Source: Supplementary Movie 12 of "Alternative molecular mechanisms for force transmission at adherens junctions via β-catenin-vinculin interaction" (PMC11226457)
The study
The authors ask how mechanical force passes between epithelial cells at adherens junctions, the cadherin-based contacts that are coupled to the actin cytoskeleton. They focus on the junction proteins α-catenin, β-catenin and vinculin, using molecular modelling, super-resolution imaging, laser cutting of junctions and migration assays, mostly in MDCK cells with normal or reduced α-catenin.

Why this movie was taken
It is a wound-model migration assay on PC3 cells, a human prostate cancer line that lacks α-catenin. Cells were grown to confluency around a PDMS block on a fibronectin-coated well; the block was then removed, leaving a cell-free area with no cutting of the cells. Single panel, transmitted light, no fluorescent marker, so grey levels do not report any protein. In the first frame the cell layer is at the left and the cell-free area at the right. Muvicyte imaging system, 20x objective (NA 0.4). The methods give one image every 20 min for 48 h, which fits the 144 frames. No clock or scale bar is visible.

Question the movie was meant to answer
How do cells without α-catenin behave, individually and relative to their neighbours, when a free edge is opened beside them?

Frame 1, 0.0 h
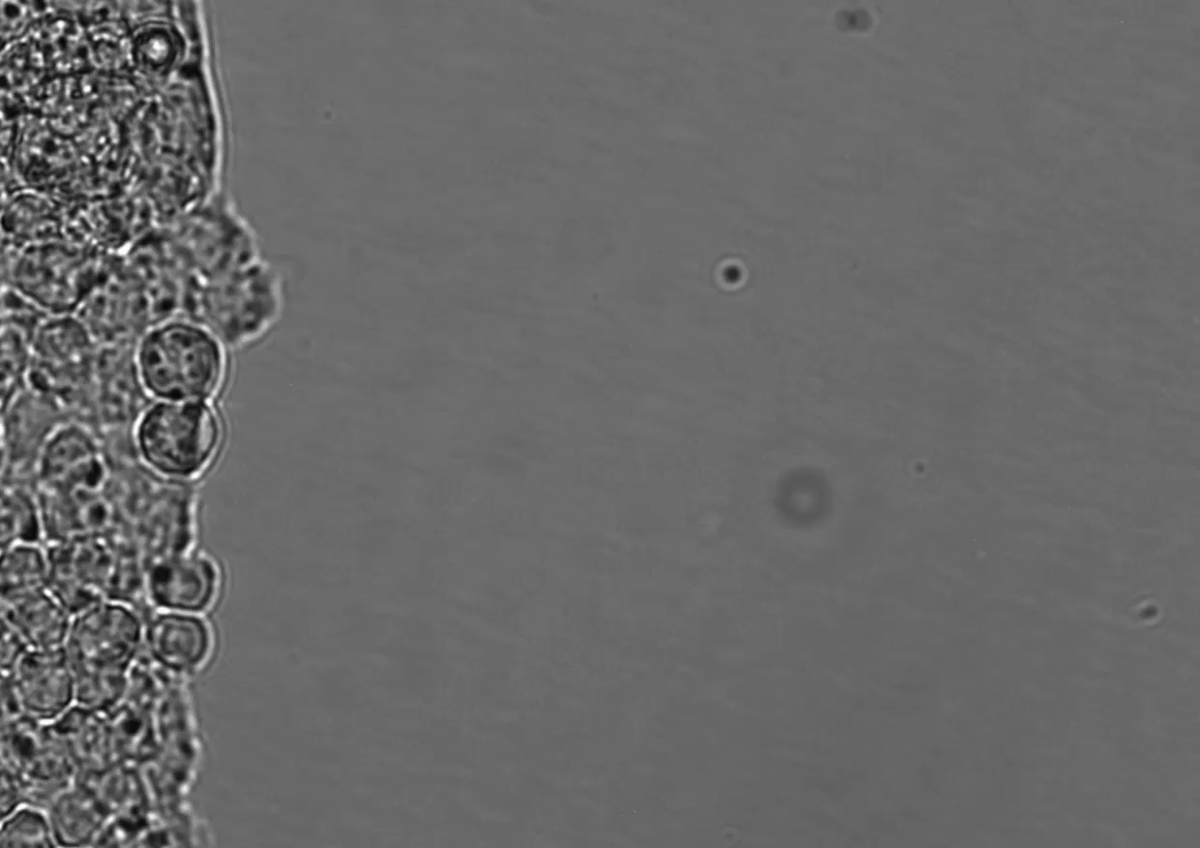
PC3 cells migrate by pushing out actin-driven lamellipodia, gripping fibronectin through integrins and contracting with myosin. In epithelia with intact adherens junctions, cadherin binds β-catenin, β-catenin binds α-catenin, and α-catenin holds actin and recruits vinculin under tension, so one cell's pull reaches its neighbours and a sheet can advance together. PC3 cells lack α-catenin, so their cadherins may still touch but should be poorly coupled to actin. Opening a free edge without injuring cells gives the margin room to move, and tests whether neighbours still advance together or leave one by one.

At the start the population is still packed, and its margin largely keeps the straight line set by the PDMS block. The cells are already uneven in state: many are rounded with sharp refractile outlines, including two touching pairs at the margin, while others are flatter and their borders hard to trace. The rounded pairs could be recently divided daughters or simply weakly spread cells; one frame cannot decide. At one site a thin, ruffled-looking protrusion, from perhaps one or two cells, already reaches past the margin, probably early spreading onto the fibronectin. No cell has yet detached into the open area, so nothing here shows whether movement will be collective.

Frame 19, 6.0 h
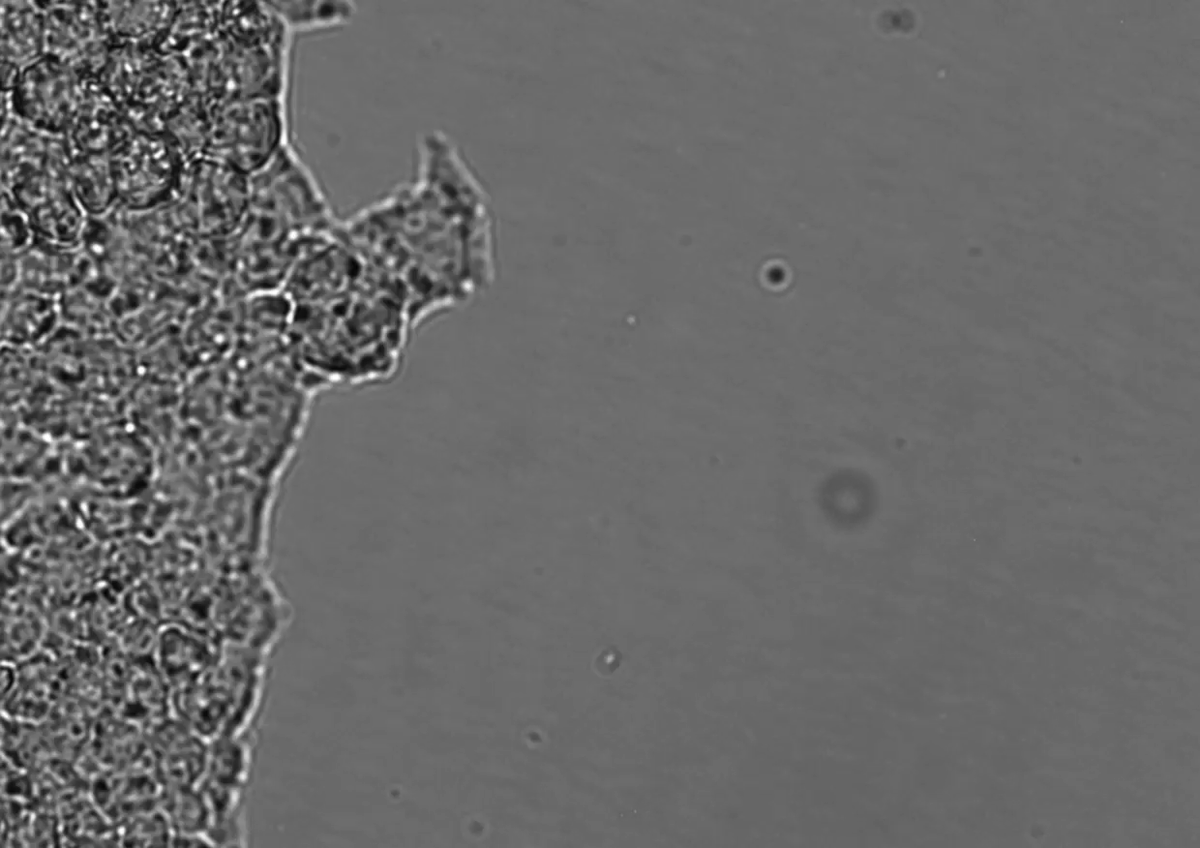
The free edge has turned a few marginal cells migratory, while most of the margin creeps forward by less than half a cell diameter once the shift of the field at the first interval is discounted. The cell at the early protrusion first stretches along the margin, then turns outward by 3 h. By 6 h it has a broad fan-shaped front and a pointed extension, probably actin-driven lamellipodia gripping fibronectin. It has not left: a rounder cell follows behind it, joined by a contact that looks narrow at 5 h and broader at 6 h. The follower may be pulled or may be migrating on its own.

Beside them, the margin is drawn into a smooth concave edge, which suggests contractile tension between anchored cells, so lack of α-catenin has not abolished cohesion here. The rounded marginal pairs behave differently from each other. The pair next to the protrusion becomes irregular within 20 min, and by 1.3 h its place is taken by a broad, granular rounded body that moves out to become the follower. The other pair is reduced to one ragged lobe that persists beyond 3 h. Neither simply respreads as newly divided daughters should, so the 0 h pairs are weak evidence for mitosis. A second protrusion appears further along the margin by 5 h, so advance remains local and uneven.

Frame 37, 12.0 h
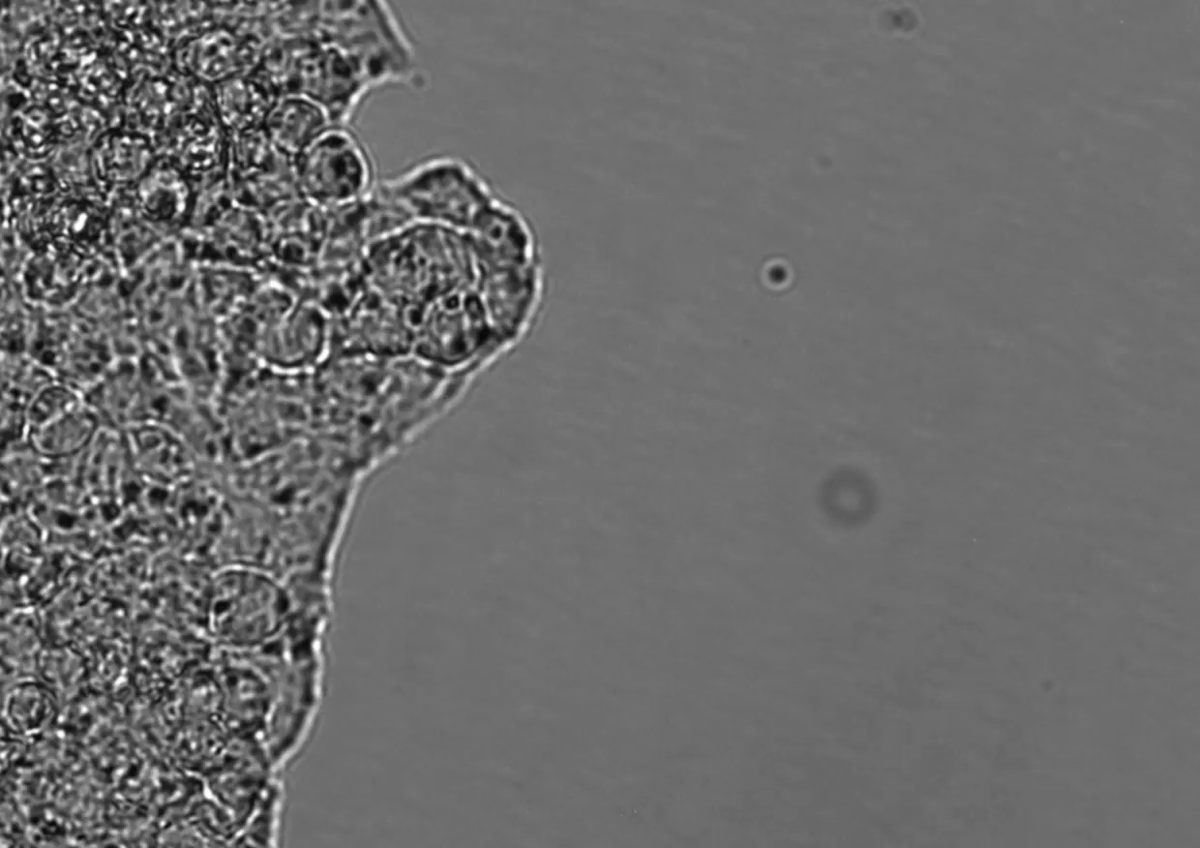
The outward-moving cells stay attached, and their neighbours fill in behind them, so the narrow two-cell outgrowth becomes a broad multicellular bulge. The front cell loses its pointed extension by 7 h, then spreads sideways and by 9 h lies as a crescent around the rounder follower. Its forward progress slows: the tip gains about two thirds of a rounded-cell diameter in six hours, while the adjoining flank advances by one or more. By 12 h several cell outlines share the bulge beneath a smooth edge. This weakens the idea that the narrow contact was a prelude to escape. Residual adhesion, crowding from behind and each cell's own crawling could all keep the group together; the images cannot show force passing between cells.

Marginal cells also divide while staying in place. In the cleft beside the bulge, one becomes a sphere at 9.0 h and is replaced by two touching smaller spheres at 9.3 h, each about three quarters to four fifths of its diameter, close to the 0.79 expected if its volume is split equally; both lose their round outlines within 40 min. The front cell probably does the same: it rounds into a large lobe at 10.0 h, two rounded bodies stand there at 10.3 h, and they flatten along the edge by 11.3 h. Division therefore adds cells at the margin without releasing them. Another marginal protrusion extends early, then largely stalls.

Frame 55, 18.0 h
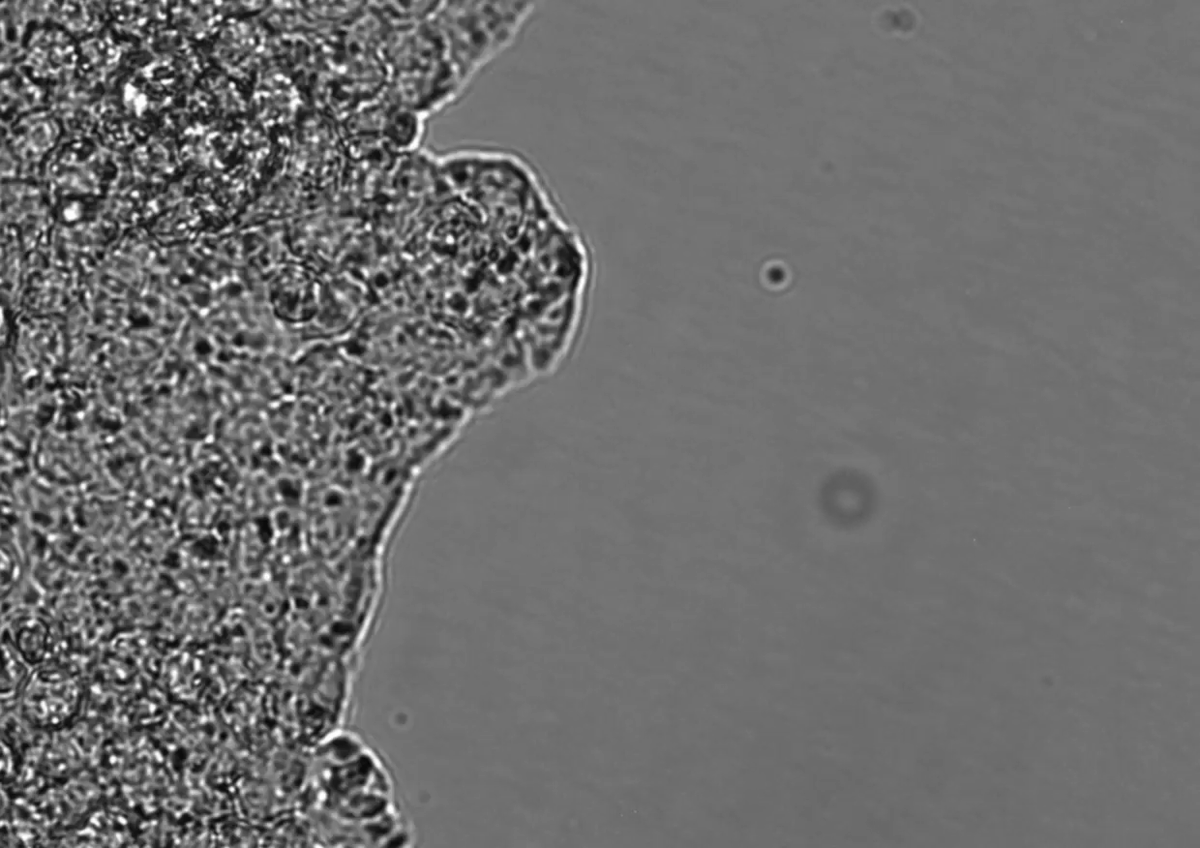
The PC3 population now advances on a broad front instead of through one leading group: over six hours the bulge tip and the flank beside it each gain about two thirds of a rounded-cell diameter, and no cell detaches. Staying together, however, does not make the margin a stable unit. From 12.3 h the bulge's front cells round into separate lobes, one almost a sphere at 12.7 h, and by 14 h the flank's smooth edge has become scalloped, each cell bulging on its own with little retreat of the margin. Much of the flank is smooth again by 15 h, and most of the edge by 18 h.

I should therefore qualify the earlier tension reading: any contractile edge here is transient. Two processes probably mix. Some lobes may be mitotic cells: a large flank lobe at 13.7 h gives way to two smaller ones at 14.0 h, and these flatten by 14.7 h. But several neighbours round together at 13.7-14 h, which is more than coincident mitoses would readily explain; they may withdraw lamellipodia and round up under cortical tension, then respread. Weak junction-actin coupling would fit, but is not measured.

The stalled protrusion beyond the cleft becomes blunt by 16 h, then its region advances broadly, while rounded cells protrude at the far end of the flank. Crowding from behind could contribute, since densely packed, refractile cells persist in the interior.

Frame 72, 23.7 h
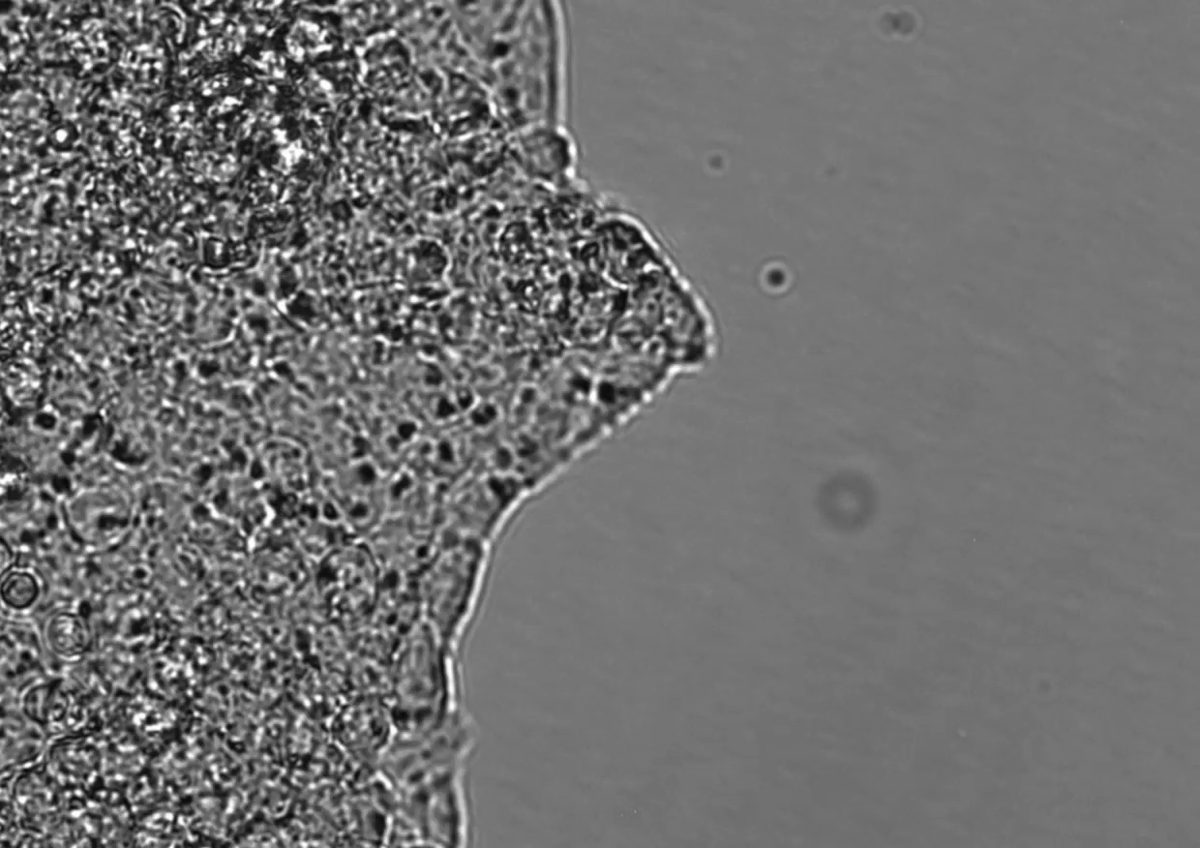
The PC3 margin keeps advancing as an attached population, while its cells switch between rounded and spread states. The bulge tip gains about one and a half rounded-cell diameters, the flank nearest it up to two and the far flank about one and a third, with no cell detaching. Rounded cells also occupy the cleft and the margin on both sides of it moves out, reducing it to a shallow notch.

At the flank's far end a marginal cell probably divides. A smooth stretch of edge bulges at 19.3 h, rounds into a large near-sphere at 19.7 h, and is replaced at 20.0 h by two touching lobes, each about two thirds of its diameter. Both flatten by 20.3 h and the edge there is thin and smooth by 21.7 h, after moving forward. A similar step, one lobe to two smaller ones, occurs beside the tip at 21.0-21.3 h, though outlines overlap there. Respreading of daughters thus contributes to the gain.

The tip behaves differently. A cell stays rounded from about 19 to 21.7 h, too long and without splitting to read as an ordinary mitosis, while a thin lamella extends beside and around it. The tip moves fastest over the next hour, as the cell loses its rounded outline and the front becomes pointed. Lamellipodia from its neighbours, and later its own respreading, are probably responsible. Staying together still does not show that force passes between cells.

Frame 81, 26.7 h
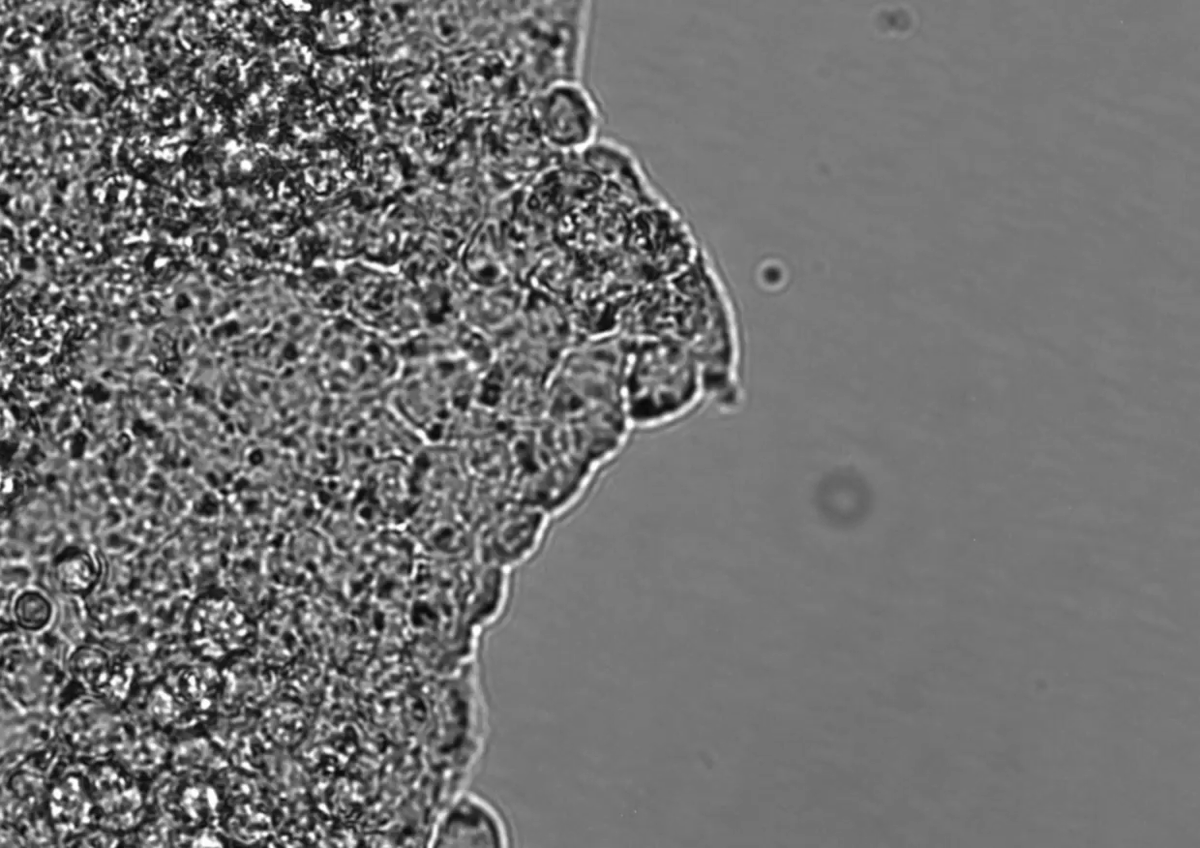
The PC3 margin enters a new bout of rounding and its advance slows: the tip gains about a third of a rounded-cell diameter in 3 h, and most of the flank gains less than one. This fits the earlier view that spreading drives the gains.

One cell at the flank's far end balloons into a sphere at 24.0 h and is already flat by 24.3 h, with a small rounded outline at its site at 24.7 h, while the rest of the edge stays smooth. By 25.3 h two adjoining flank cells bulge out, then broaden by 25.7 h. A lobe swells near the notch from 25.7 h and an oval cell bulges from mid-flank at 26.0 h. At both places one body becomes two smaller rounded ones by 26.3 h, and all flatten by 26.7 h. Division is the simplest reading of these two events, although neither spindle nor furrow is resolved and rounding of a neighbour could mimic it. The other bulges show no such split, so bursts of cortical contraction outcompeting spreading, or large blebs, remain likely for them.

From 25.3 h, borders several cells behind the margin also sharpen, so cells there are probably rounding up against one another, perhaps opening narrow clefts. Weak junction-actin coupling would favour this, but no cell detaches, so some adhesion or crowding still holds the population together.

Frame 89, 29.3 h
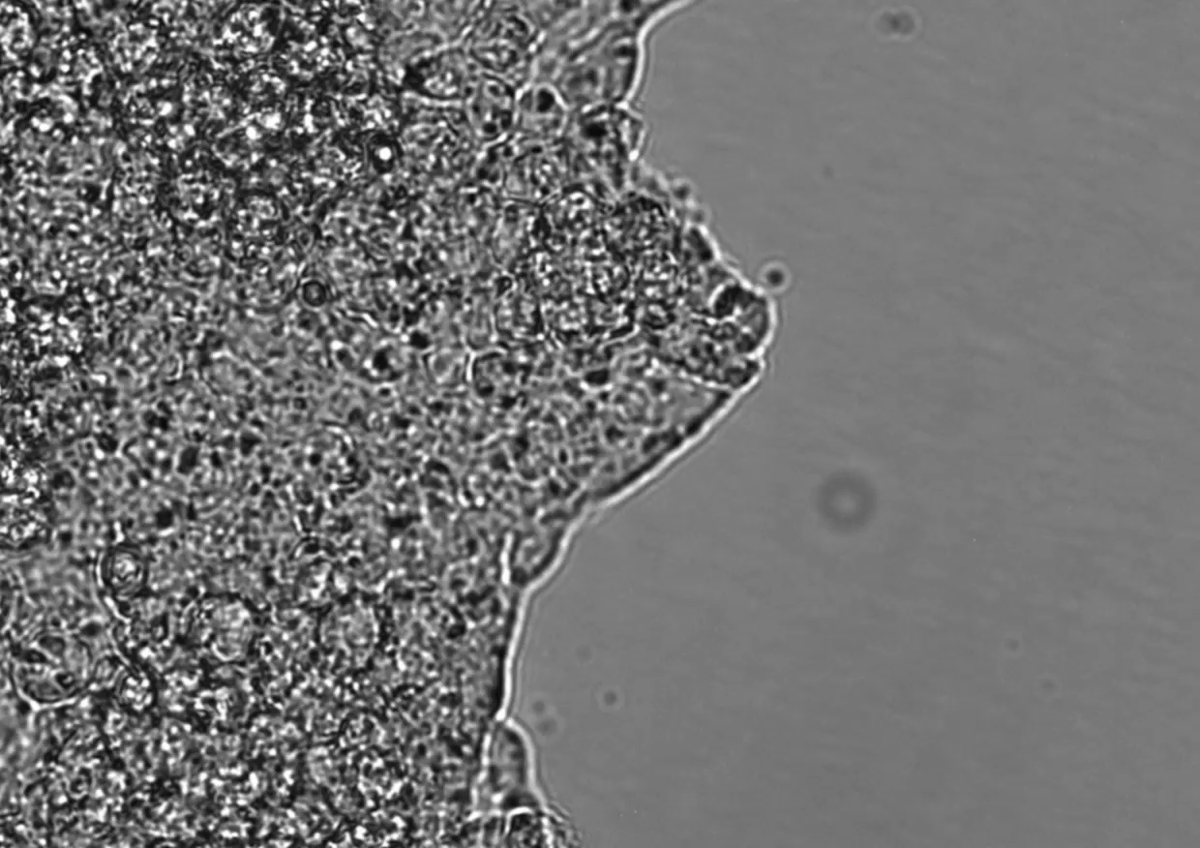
The flank cells leave the bout of rounding and respread, and the PC3 margin advances again, but only in places. Their lobes merge into a mostly smooth edge by 27.7 h, and by 29.3 h the flank nearest the tip has gained up to nine tenths of a rounded-cell diameter, while most of the far flank gains about half.

The tip cells do the opposite, and at least one probably divides. The thin front lamella gives way to two distinct rounded cells by 28.0 h, the outer one still holding out a short spike. The lower cell, almost spherical with a sharp outline at 27.7 h, stands among several smaller rounded bodies at 28.0 h, then loses its outline as the flank straightens. The outer cell becomes a clear sphere at 28.7 h; at 29.0 h two smaller touching spheres occupy its place, about two thirds and four fifths of its diameter, and they flatten by 29.3 h. Loss of one large sphere, gain of two smaller ones and quick flattening fit mitotic rounding, cytokinesis and respreading, though chromosomes are not resolved. The tip gains about half a diameter, and the bulge's side toward the cleft barely moves. Neighbours therefore round and spread out of step, partly because they enter mitosis at different times.

The rounded cleft cell moves outward and flattens, and the margin beyond advances about one diameter. Many sharp borders behind the flank fade, so any clefts there were probably transient. No cell detaches.

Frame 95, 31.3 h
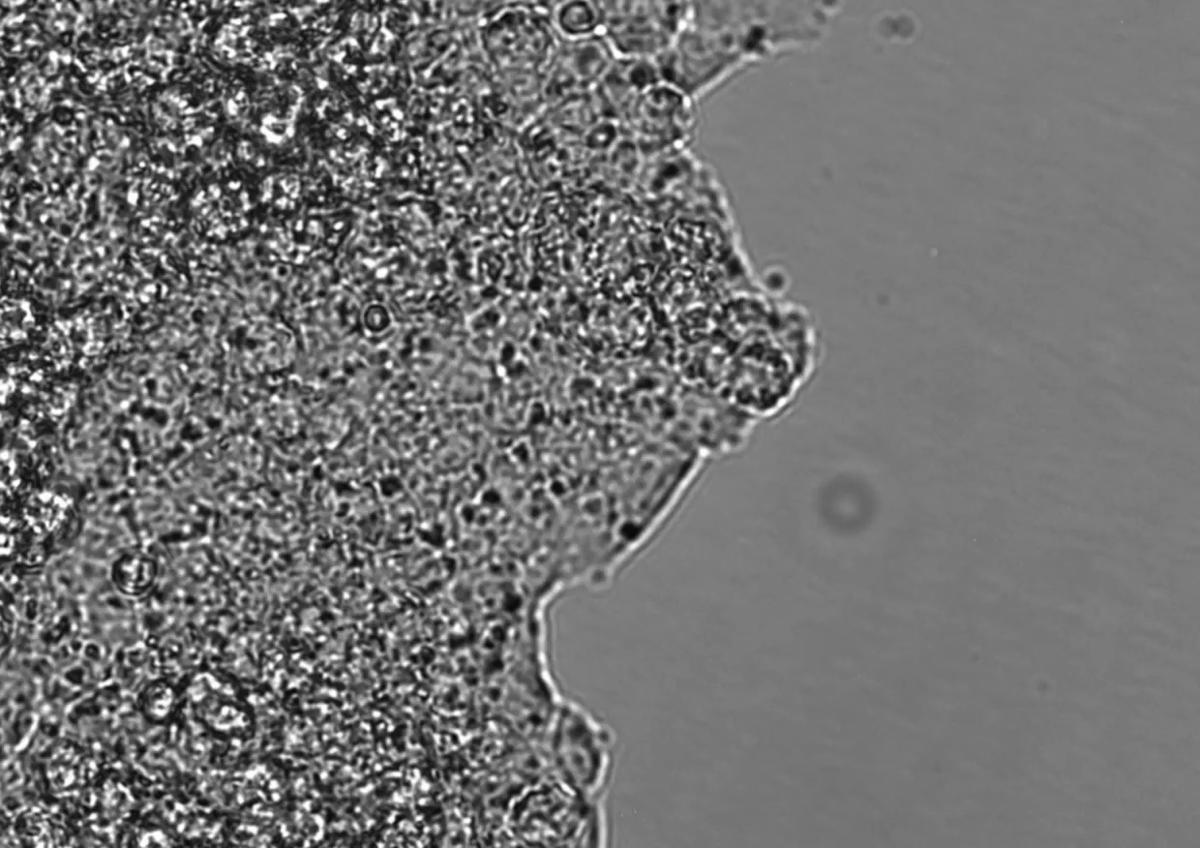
The PC3 margin keeps advancing as an attached population, but its leading activity shifts. Beyond the cleft, a broad, thin protrusion appears by 30.3 h and extends roughly two rounded-cell diameters into the open area by 31.3 h. Its flat, ragged front suggests an actin-driven lamellipodium gripping fibronectin. Because the cleft cells advance less and one remains rounded, the cleft deepens again, this time through unequal spreading rather than retreat.

The bulge flank gains between half and nine tenths of a diameter and the tip just under half. At the far end of the flank, rounded cells bulge and broaden from 30.0 h, while the cells between gain less, leaving a new concave step. Each stretch of edge therefore advances on its own schedule, consistent with weak mechanical coordination, although contact persists.

At the tip, a rounded cell shows a line across it at 30.7 h, and two rounded outlines lie there by 31.3 h. This could be division, but overlap or renewed rounding of neighbours remains possible.

